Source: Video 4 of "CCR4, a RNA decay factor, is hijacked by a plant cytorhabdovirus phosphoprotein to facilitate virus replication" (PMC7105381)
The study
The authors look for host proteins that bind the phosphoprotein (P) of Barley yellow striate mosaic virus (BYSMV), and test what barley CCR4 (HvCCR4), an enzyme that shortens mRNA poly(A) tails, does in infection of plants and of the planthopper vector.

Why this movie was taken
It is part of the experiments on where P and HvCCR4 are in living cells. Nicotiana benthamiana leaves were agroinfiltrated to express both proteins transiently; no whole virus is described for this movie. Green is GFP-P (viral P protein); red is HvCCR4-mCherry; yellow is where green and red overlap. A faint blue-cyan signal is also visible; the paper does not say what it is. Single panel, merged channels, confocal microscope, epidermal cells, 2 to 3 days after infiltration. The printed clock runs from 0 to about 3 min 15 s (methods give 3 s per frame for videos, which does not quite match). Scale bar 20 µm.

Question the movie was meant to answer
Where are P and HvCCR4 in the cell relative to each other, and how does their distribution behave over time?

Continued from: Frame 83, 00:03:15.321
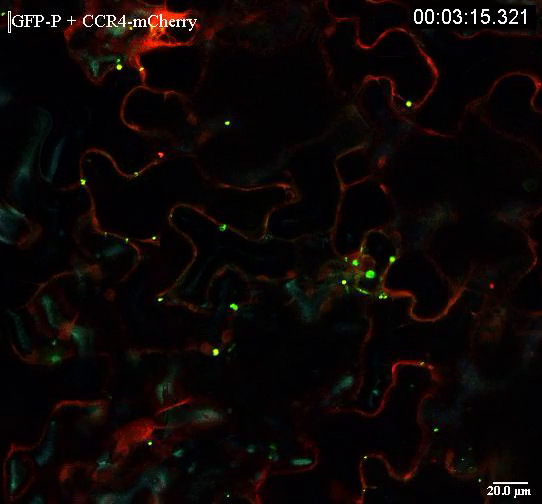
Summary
In these epidermal cells, a thin streaming layer of cytoplasm around the vacuole carries P and HvCCR4. HvCCR4 traces this cortical layer and its thicker pools throughout. P is concentrated in bodies up to several micrometres across, many with HvCCR4 signal. From 0:10, bodies slide along cell edges, typically at 0.5-1.4 µm/s if identities are followed correctly. Strands form and vanish; one body travelled about 19 µm along a strand route by 2:03. Inert tracer bodies and organelles stream at 0.6-1.5 µm/s in this species [PMC4591342], and latrunculin B, which disrupts actin, slows BYSMV P granules and ER streaming alike [PMC8887900]. Actin was not tested in this movie.

Mobility is uneven. The largest central body and the left HvCCR4-rich spot hardly move, while the right spot shifts about 14 µm between 1:02 and 1:12 and then stays near its new place. Bodies meet, pass and part (0:51, 1:12) without proven fusion. A large P body comes into view at 2:14 and another is lost at 3:05-3:15, most simply through depth. Appearances and losses, and the patchy or hollow look of some bodies, are therefore weak evidence for assembly, dissolution or a shell. The far-left cell loses its HvCCR4 outline at 1:12 and does not regain it, while its neighbours are little changed. That is a change in one cell or its surface, of unknown cause.

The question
The movie answers partly. P and HvCCR4 overlap in many bodies from 0:00 to 3:15, clearly around the central cluster, but most HvCCR4 stays cortical. Some bodies are P-dominated, and two spots are HvCCR4-rich with little P (0:00, 0:51, 3:15). The overlap is carried along: at 2:03 a body keeps both signals over a long journey, and at 3:05 another keeps nearly all its HvCCR4 signal off the lined edge, so some sharing outlasts chance contact. At 2:03 other bodies vary in HvCCR4 signal as nearby cytoplasm changes, so some overlap is proximity. In the paper's companion movie with the P-body marker DCP1, P bodies lie beside DCP1 bodies and mostly stay distinct, so sharing is not general to decay factors. Binding, recruitment and exchange remain unresolved, and without whole virus nothing here shows replication.

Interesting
1. P bodies touch without visibly merging. One pair stays two-lobed from 3:05 to 3:15, and an unequal pair lies side by side from 2:34 to 3:15 without evening out its HvCCR4. Elsewhere, BYSMV GFP-P granules fuse and recover about 57% of bleached signal in 150 s [PMC8887900], so they are not simply solid. Slow fusion, a surface barrier or separation in depth could explain this. Confidence is moderate. Fast volumetric imaging and photobleaching half a body would test it.

2. HvCCR4-rich spots with little P persist. The left one is present throughout and nearly stationary. They could be P-bodies excluding P, tethered sites or overexpression aggregates. Confidence is high for the left spot's persistence, moderate that the right spot is one spot throughout, and low on identity. Co-imaging DCP1 or DCP2, HvCCR4 without P, and actin disruption would help.

3. One large P body gains HvCCR4. Below the central lobes, HvCCR4 relative to P about doubles between 2:34 and 2:44 and stays high to 3:15, with dim cytoplasm around it. It may be recruiting HvCCR4; rotation or replacement could look similar. Confidence is moderate that the signal rises, low on cause. Faster z-stacks and photobleaching of HvCCR4 would decide.

